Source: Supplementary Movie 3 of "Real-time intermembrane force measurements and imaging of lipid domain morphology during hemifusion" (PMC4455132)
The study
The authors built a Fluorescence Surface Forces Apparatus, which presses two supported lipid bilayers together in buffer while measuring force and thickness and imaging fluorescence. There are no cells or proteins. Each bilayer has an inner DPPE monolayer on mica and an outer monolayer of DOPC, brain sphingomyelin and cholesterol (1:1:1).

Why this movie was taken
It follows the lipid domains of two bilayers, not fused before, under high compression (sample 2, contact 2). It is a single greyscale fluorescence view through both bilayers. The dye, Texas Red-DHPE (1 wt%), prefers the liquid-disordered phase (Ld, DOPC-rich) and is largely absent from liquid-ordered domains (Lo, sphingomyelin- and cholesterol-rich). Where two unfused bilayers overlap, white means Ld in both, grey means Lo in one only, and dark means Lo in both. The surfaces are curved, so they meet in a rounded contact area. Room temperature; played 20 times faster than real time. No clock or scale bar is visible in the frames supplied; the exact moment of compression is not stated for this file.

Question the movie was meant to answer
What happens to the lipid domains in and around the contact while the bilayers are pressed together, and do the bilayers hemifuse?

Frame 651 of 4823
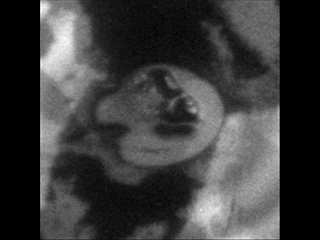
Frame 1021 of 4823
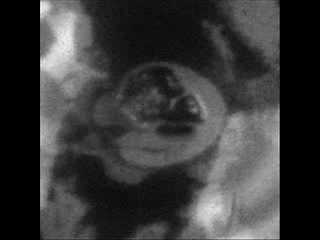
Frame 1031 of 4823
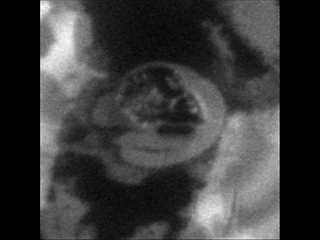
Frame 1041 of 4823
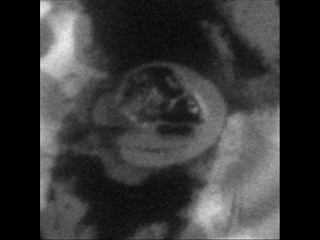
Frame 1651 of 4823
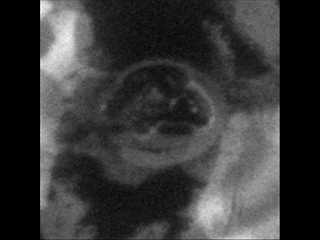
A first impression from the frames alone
The final cleared outline reproduces the outline of the early contact, including its notch. Seen: by frame 138 the new dye-bearing contact already has a left lobe, and a dark notch separates it from the lower contact. The lobe then dims until it almost merges with its surroundings (about 1102-1929). From about 2066 the cleared region grows back into nearly the same lobe and stops at nearly the same notch, which persists to 4821. The notes treated the notch as a failure of late rounding, but it predates clearing. Inference: the limit to clearing was set when the contact formed and outlasted the loss of dye contrast. A mechanical template (local gap, particle, step in the mica or DPPE) would do this. A patch of initial Lo that resists hemifusion is an alternative, weakened because the dark notch gains dye by about frame 1021.

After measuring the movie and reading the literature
Fused membrane patch keeps first contact's notched outline
In the one contact filmed, the merged patch between two artificial membranes ended with the same lobe and notch that the contact had in its first minutes; this fits a border set by the shape of the squeezed contact, but the gap between the membranes was never mapped there.

What could not be tested comes first: the gap between the surfaces was not mapped at this contact, and the contact was not pressed again. The cause of the shape is therefore inferred.

What is seen is sound. Two supported bilayers were pressed together and a dark, hemifused patch slowly filled their contact. The patch ends with a lobe and a notch on its left side, and the contact already had both by frame 64. When the final left outline was laid on earlier frames and compared with 4,000 random placements, it matched the contact at frames 64-560 (p=0.031 to 0.0002, best shift 1-3 pixels). It did not match around 1378, when contrast was lost, or before contact. The notch alone matched less exactly (p=0.083 to 0.006, 5-6 pixels). A cruder edge-map test failed to detect the notch. Independent edges differ by 0-5 pixels. The lobe tip was close to its final place from the start; the notch roof advanced 3-5 pixels, like the rest.

What set the border? The inner corner of the notch was ordinary grey before contact and darkened afterwards. A dark strip crossing the later border brightened inside the contact and darkened in the notch. In the one comparable movie, a notch of leftover ordered lipid disappeared and the contact became a smooth ellipse (Fig. 5). These facts favour a lobed mechanical footprint, filled first by lipid expulsion and then by hemifusion.

Some results go the other way. Before contact, the left outline had reversed contrast, in the 2.4% tail of random placements, so the lobe's outer edge may follow an original domain border. The notch alone shows no such match. Expelled lipid may also have helped to hold the notch, since its corner stayed dark until about frame 2066, not 1021 as the reader thought; but the halo is darker along the top than in the notch.

The paper states that hemifusion grows to the size of the initial contact or slightly beyond and calls final contacts ellipsoidal or circular. Supplementary Fig. 7b, the same contact at 2.5 hours, shows lobe and notch without comment. The nearest other paper opened concerns pinned points in rupturing double bilayers, not hemifusion.

The finding is one contact of one with such a notch, against one comparable movie without. It is a real, modest exception to the described ellipse, within a rule the authors already stated.

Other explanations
A. Original domain layout set the outline: about 20%. For: reversed pre-contact contrast along the lobe; notch roof near a dark strip. Against: the notch corner was grey before contact, and the strip cleared inside the contact; no pre-contact match for the notch alone; the Lo notch of Movie 2 was transient.
B. Lo or other lipid expelled at contact packs into the notch and pins the border: about 14%. For: the corner darkens after contact and stays dark to about 2066. Against: the dark halo is not deepest there (minimum 36 in the notch, 19-20 along the top at 280); the notch outlasts the dark corner. It cannot by itself explain a notch present by frame 64.
C. Optical effect (interference at small gap, glare) as the whole story: about 4%. Against: the rim and notch are seen again at the upper surface at 2.5 h. Interference may still add to the early halo.
D. Drift, splice, scaling or chance resemblance: about 2%. Against: checks.

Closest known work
Nearest: PMC4455132 (opened; the source). Same: hemifusion stops at about the initial contact. Left as new: the final outline keeps a concave notch and lobe, and most of the notch did not follow an original domain.
PMC5102442 (opened): pinned points in double bilayers nucleate ruptures and shape them. Same: fixed points shape a spreading bilayer change. Differs: rupture rather than hemifusion, no pressed contact, modelling with confocal images.
PMC7474073 and PMC10178265 (abstracts only): geometry or substrate places lipid domains; no hemifusion or compression. Six searches found no notched hemifusion outline. That contacts in this apparatus can be irregular is background knowledge.

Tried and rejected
Watershed of the early contact: leaked at weak edges. Unsigned edge-map placement null: crowded with noise edges, notch not detected, result reported; replaced by a signed-contrast null with a positive control. My earlier statements that the halo is deepest at the notch and that lobe and notch were both fixed at once were tested and withdrawn. Patch registration before and after contact: 0.5 px or less, except one region at up to 2.2 px in x. A collinear mica step through the notch roof and an inner dark bar: neither supported nor excluded. Newton fringes do not cover the notch, so no gap map.

